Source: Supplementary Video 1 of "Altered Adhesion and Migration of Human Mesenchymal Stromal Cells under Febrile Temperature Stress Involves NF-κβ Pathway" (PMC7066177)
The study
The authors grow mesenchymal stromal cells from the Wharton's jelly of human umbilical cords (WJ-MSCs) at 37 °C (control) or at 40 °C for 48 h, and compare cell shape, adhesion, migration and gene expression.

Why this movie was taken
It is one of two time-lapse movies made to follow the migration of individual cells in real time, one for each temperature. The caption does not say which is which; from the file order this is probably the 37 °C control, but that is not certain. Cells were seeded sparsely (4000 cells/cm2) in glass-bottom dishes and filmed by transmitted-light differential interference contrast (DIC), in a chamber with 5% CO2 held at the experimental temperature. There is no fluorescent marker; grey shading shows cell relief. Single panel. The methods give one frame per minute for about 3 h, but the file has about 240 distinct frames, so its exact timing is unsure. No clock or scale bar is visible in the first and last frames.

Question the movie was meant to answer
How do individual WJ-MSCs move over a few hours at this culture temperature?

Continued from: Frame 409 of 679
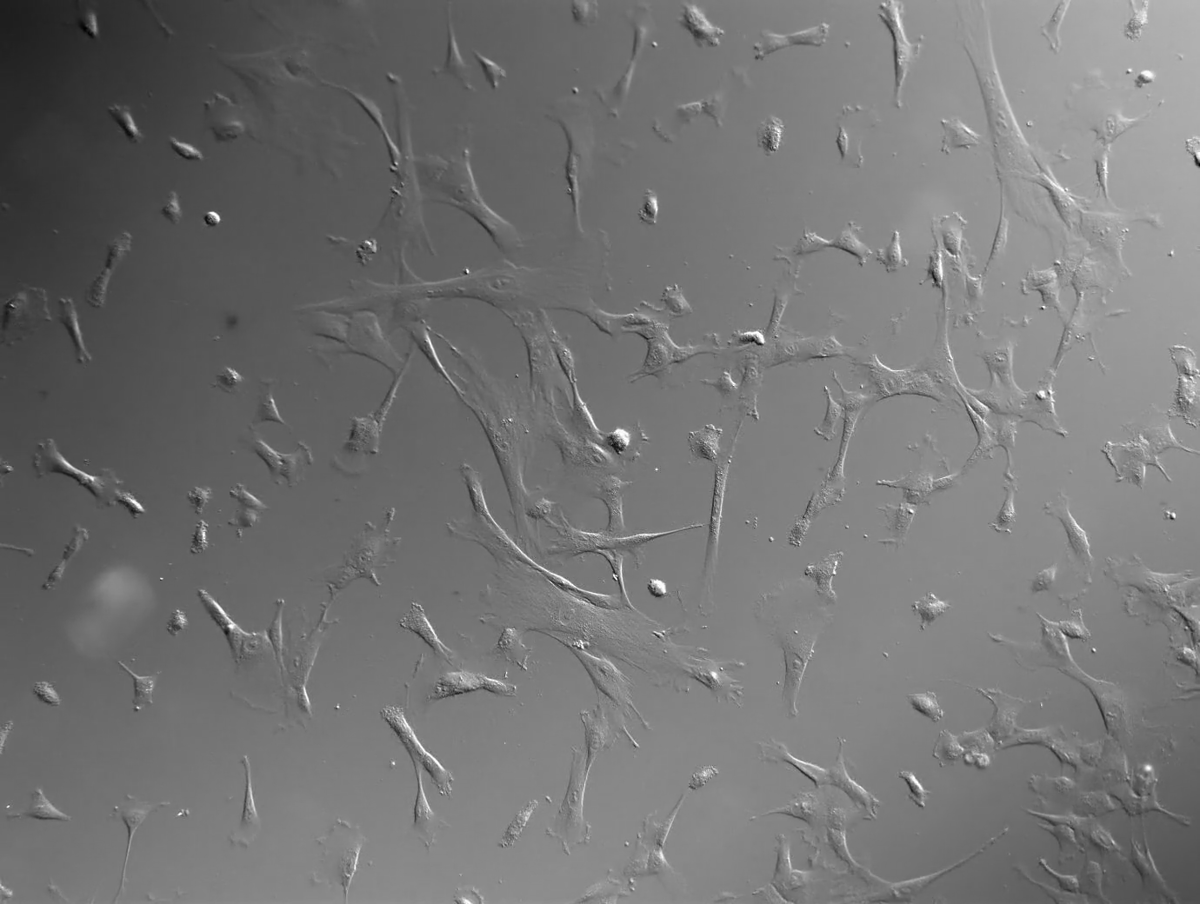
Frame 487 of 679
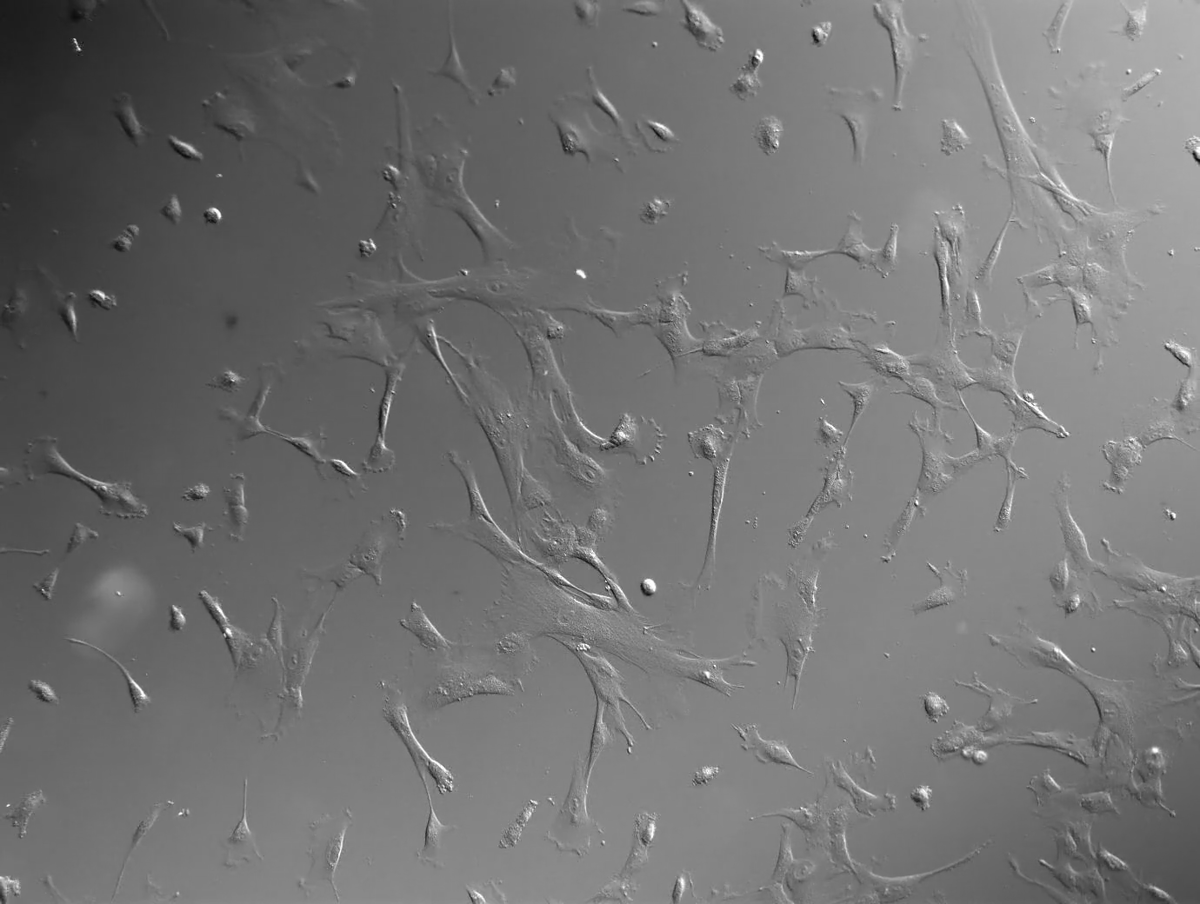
Contraction and respreading now run side by side, so the right-hand group keeps trading contacts while its large bridging cell stays anchored. About midway, the downward cell parts from the bridge and keeps its elongated shape; later the link to the arched cell above shortens upward, as expected when myosin tension exceeds local adhesion. Nearby, a spiky compact cell stretches into a long form and contacts the bridge's lower branches, and the refractile cell lying on the bridge gradually flattens.

The upper-left ball forms a furrow almost at once and becomes a pair, so its rounding was mitotic. The two lobes then close up into one outline, either because the daughters overlap or because the furrow regresses. The ball in the central cluster instead grows a scalloped lamella and flattens without visible daughters, so its rounding was probably reversible adhesion loss. The ball over the lower cluster is still single, but it has been smooth for less time than several earlier balls took to divide, so mitosis remains open. Beside it, the long sideways process retracts, probably by adhesion release.

At left, the cell that was pushing out its lamella narrows into a spindle with little net travel, so protrusion did not become sustained migration.

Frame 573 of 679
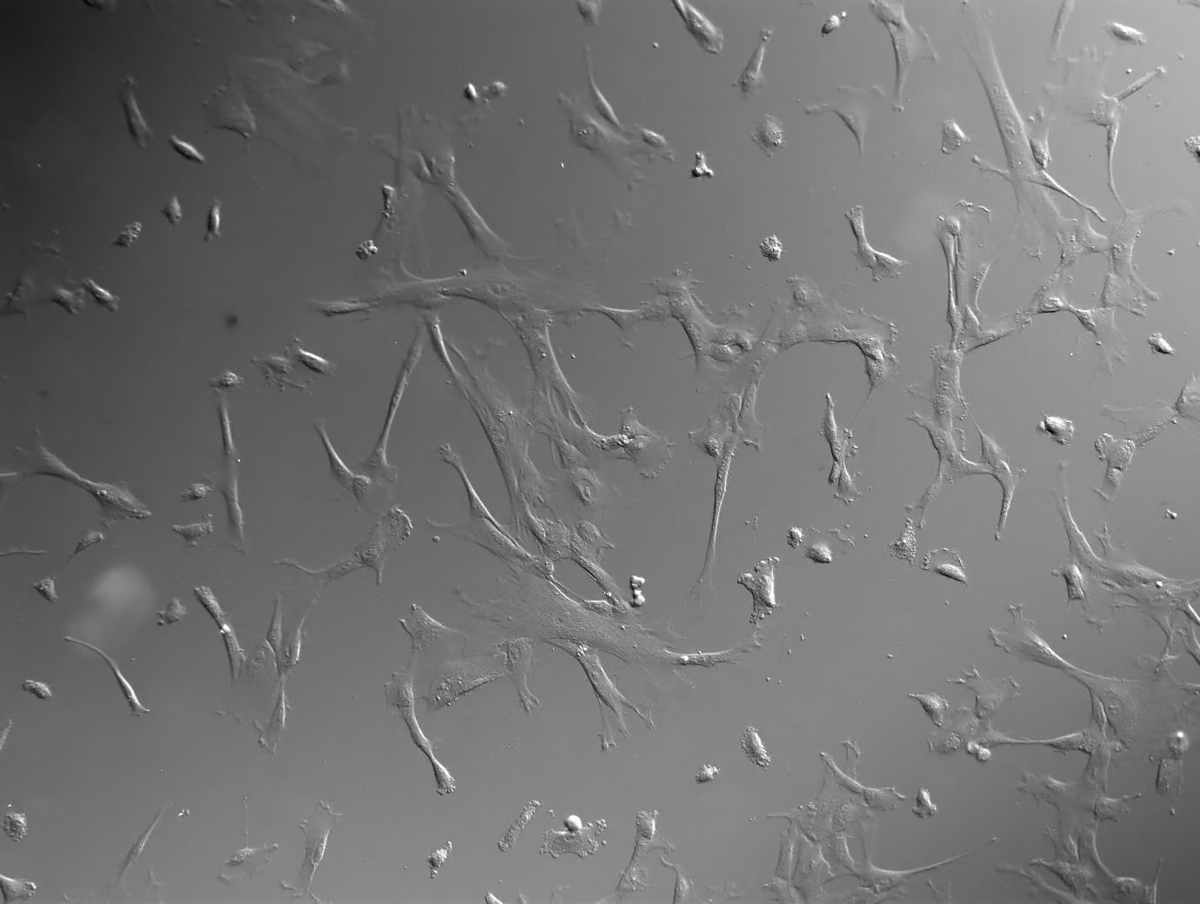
Tension now breaks one of the largest connections in the field. In the right-hand group, the bridge thins to a strand and then parts quickly late in the interval; its left side recoils into a thick lobe while its right side joins a column of cells. My earlier "anchored bridging cell" was therefore probably several linked cells under myosin tension. Slow thinning followed by a quick snap fits gradual loss of adhesion and then sudden failure.

The former disc-shaped cell at last completes a crawling step: its tail tears loose about midway, and its body jumps forward into its own lamella by roughly the width of the earlier disc. Rear adhesion, rather than lack of a front, had probably been holding it. The advance is not sustained, because its rim then pulls in as a row of small scallops, a neighbour on its lamella breaks away, and the cell contracts.

Smaller links also fail. The arched cell splits early; its left part stays tethered to the bridge for a while, then a rough ball lies free nearby, probably that cell detached. The long process below the lower cluster breaks late, and its foot becomes a compact, scalloped body with a round cell on it.

The ball over the lower cluster divides into two past midway, after about as long as a smooth ball as several earlier dividing cells, so mitosis explains it.

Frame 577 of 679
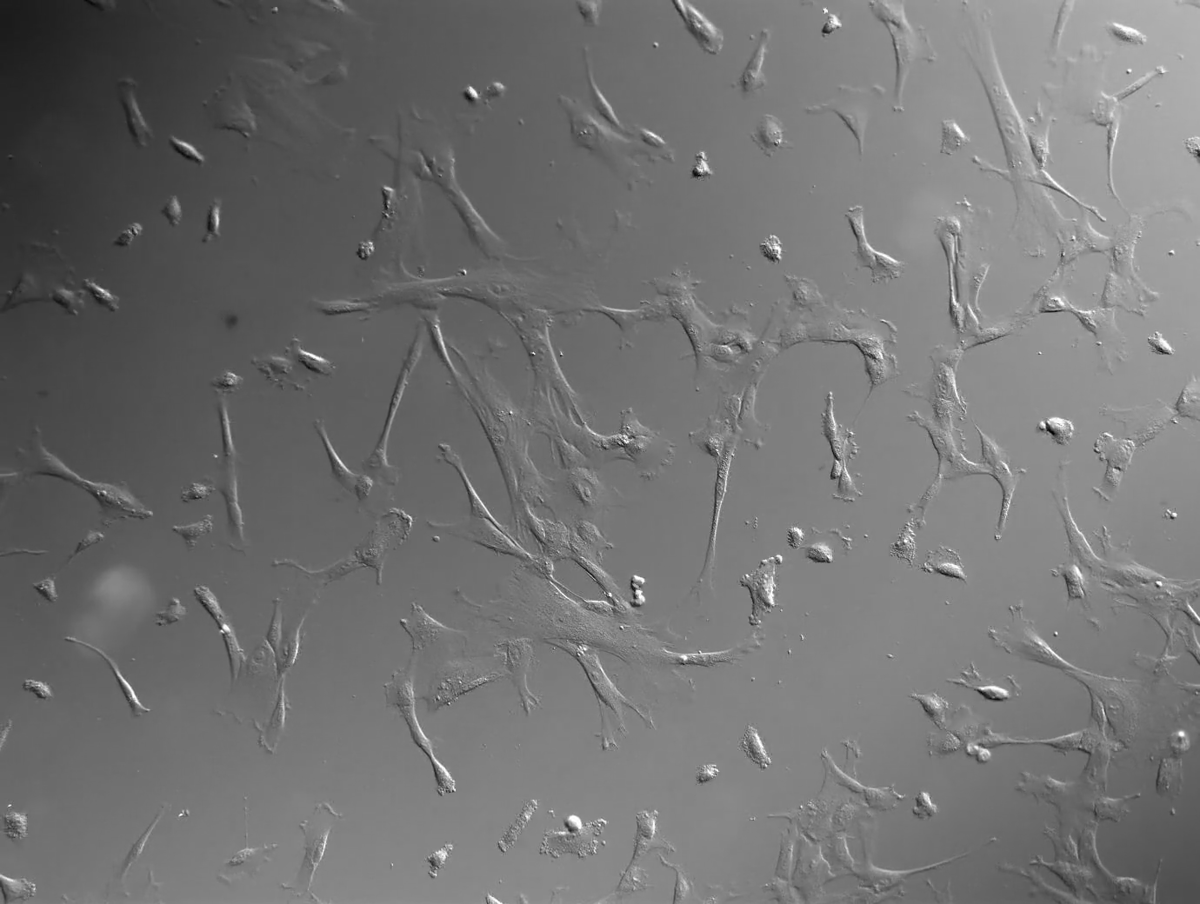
In the lower part of the right-hand group, one flat cell abruptly loses its hold on its neighbours. It was thinly spread and joined to the compact cells below; within a single step its lower side is pulled up and the whole cell condenses into a short, refractile spindle, with thin processes still reaching up and sideways. The speed suggests elastic recoil of an already tensed, myosin-loaded cortex once the weaker lower adhesions failed, while the remaining processes probably mark attachments that held. Mitotic rounding is less likely, because the cell becomes a spindle rather than a ball, and this rounding would usually be slower.

A compact cell near the upper edge also contracts from an elongated into a knobbly form, probably by a smaller loss of adhesion. The newly broken bridge stays open, its left lobe neither respreading nor recoiling much further, so most of its stored tension was probably released at the break. The large central cells hold their positions.

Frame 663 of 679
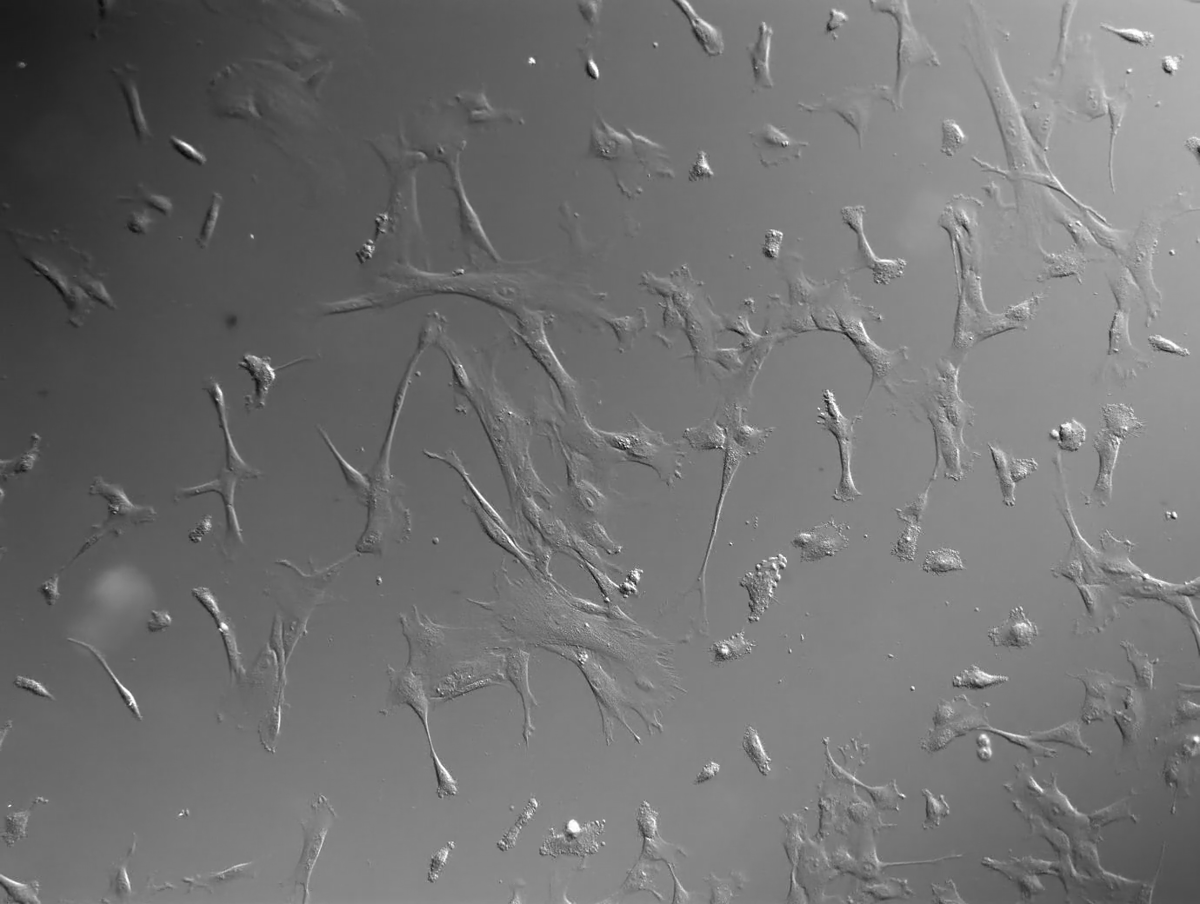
Adhesion failure still outpaces travel, but most cells that let go quickly respread. In the lower right-hand group, the column thins and parts early; its lower cells condense, then flatten again. Much later the arched cell's long upper process vanishes in one fast step, leaving a compact, scalloped body where its outer foot had been, so it was probably two linked cells, although one could have torn. Higher in that group, an arm widens its foot before pulling free as a small triangular cell. The central horizontal link and the lower cluster's sideways process also break, the latter leaving a compact body at its tip while the cluster keeps a broad, ribbed lamella. Myosin tension acting on weakening contacts would explain this sequence.

Respreading runs alongside. Near the upper edge, left of centre, two compact cells flatten against each other into ragged shapes; they were separate cells before they rounded, one of them a spindle, so this is recovery from contraction rather than daughters leaving mitosis. The ball and spindle right of the lower cluster flatten into a ruffled patch. The divided pair over that cluster only begins to look irregular. Most large central cells still stay put.

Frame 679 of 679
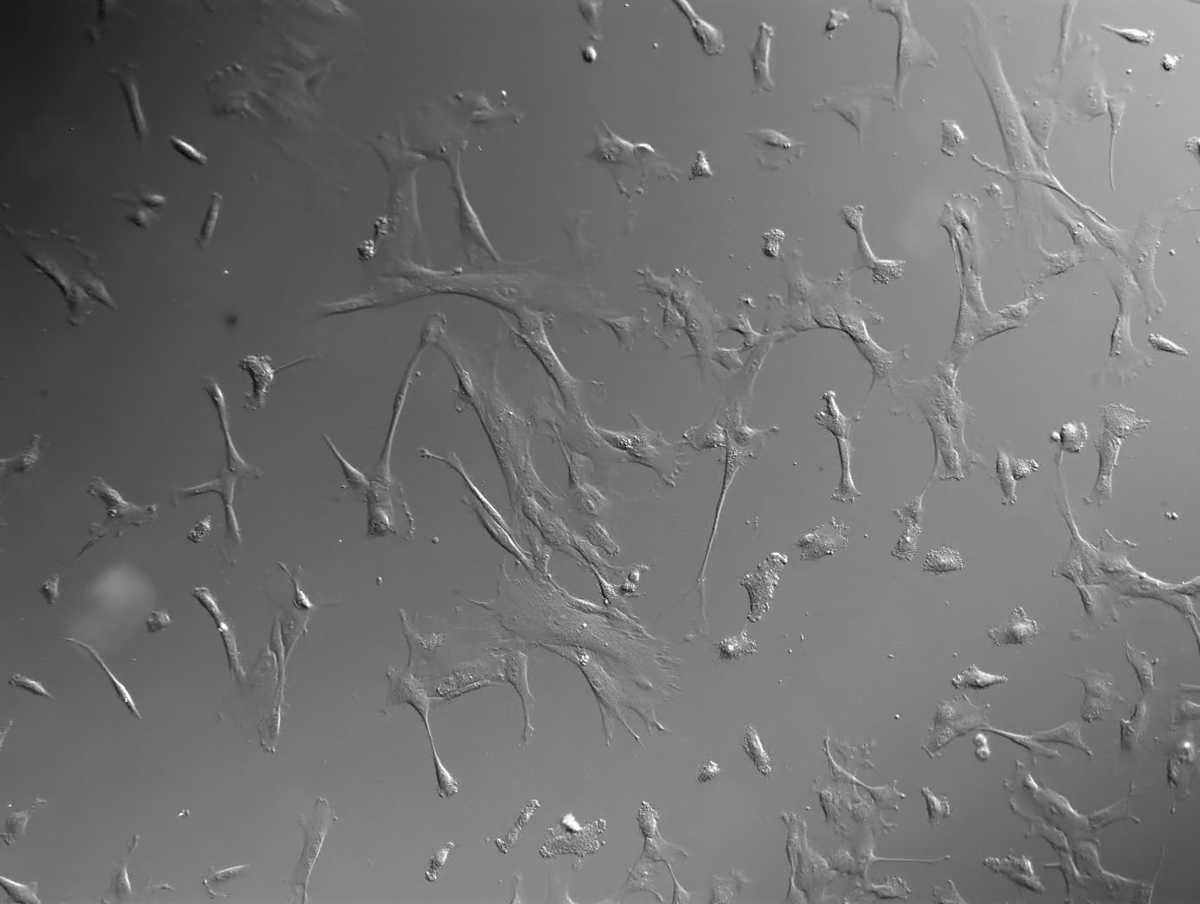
Myosin tension breaks one more contact, and both partners recoil. Left of the lower cluster, a thin, spread cell had an arm reaching the foot of the V-shaped cell; the link holds at first, then fails in one fast step. The thin cell's upper part condenses into a small refractile body, while the V-shaped cell's foot pulls up and thickens, then neither changes much. Recoil on both sides suggests the link was carrying tension that its adhesions could no longer hold.

Smaller cells also contract. Near the upper edge, a teardrop-shaped cell shortens into a ball, from mitotic entry or weaker attachment. In the right-hand group, the small triangular cell becomes two lobes, so it may have been two cells, and the lower-right neighbours draw apart.

The large cells stay anchored to the end. Across this movie, cells repeatedly lose and rebuild adhesions and divide, but few turn polarity into sustained travel; without the other temperature, this cannot be called a temperature effect.

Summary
Wharton's jelly stromal cells probably move by coupling actin-driven protrusion to adhesion and myosin contraction; DIC shows only the resulting shapes. Times are frame numbers, as the real interval is uncertain. At frame 1 the population was a mix of small compact cells, spindles and broad, overlapping cells. By 87–159 many cells had rounded, and cytokinesis in several made mitosis the best explanation for most rounding. Divisions continued to about 295 while earlier daughters flattened and respread; one sister pair stayed joined until a strand between them snapped near 370. A cell that had spread as an even disc by 159 broke symmetry by 353, then stayed in place until its tail tore loose near 535 and its body jumped forward about one disc width before it contracted. Chains of touching cells came under tension: the bridge to the right-hand group parted near 553, and other links snapped up to 679. Many released cells recoiled, and many respread, while the large central cells stayed anchored and slowly reshaped. Two late balls also formed furrows, near 416 and 541.

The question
The movie answers this partly. Individual cells protrude, pause, retract abruptly and respread, and few turn polarity into sustained travel. Large cells mostly hold position: the long horizontal cell of the central cluster is recognisable from 1 to 679, with only its left tip drawn in. Small cells change shape and contacts quickly, but those that could be followed for 150 frames or more typically shifted only about a seventh of a cell width per 100 frames; this sample favours cells that kept their shape. The clearest exception is a flat upper-left cell that crawled a little over half its length between 213 and 353 while drawing in its tail. The former disc moved in one late jump, so rear release seems to limit some cells. Without a scale bar or certain timing, I cannot give speeds in real units, and one temperature cannot show a temperature effect.

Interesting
Remodelling seems to differ with cell size: broad cells stay anchored while small ones change shape and contacts quickly, although most small cells also travel little. This could reflect cell-cycle stage, senescence or distinct subpopulations. I am fairly sure of the pattern, not the cause. Track every cell, then stain for paxillin, senescence-associated β-galactosidase and a cell-cycle marker.

Of fourteen furrows that could be followed, twelve fall between about 137 and 295, less than a quarter of the movie. Seeding or a medium change might have partly synchronised the cells, or this may be chance in a small field. The timing is clear; my confidence in a cause is low. One upper-left pair closed up again after its furrow, so cytokinesis may have failed there. Time mitoses over 24 h in several fields with histone and membrane reporters, with and without a medium change.

Cell–cell links often thin and then snap, sometimes with recoil on both sides and a small body left behind. Cells may therefore share tension and limit one another's travel. At least one link joined sisters from a division seen in the movie; several others joined cells that had simply met. I am fairly confident about tension, less so that the links are true junctions rather than overlaps. Use traction microscopy, laser cutting, N-cadherin and membrane labels, and low-dose blebbistatin.

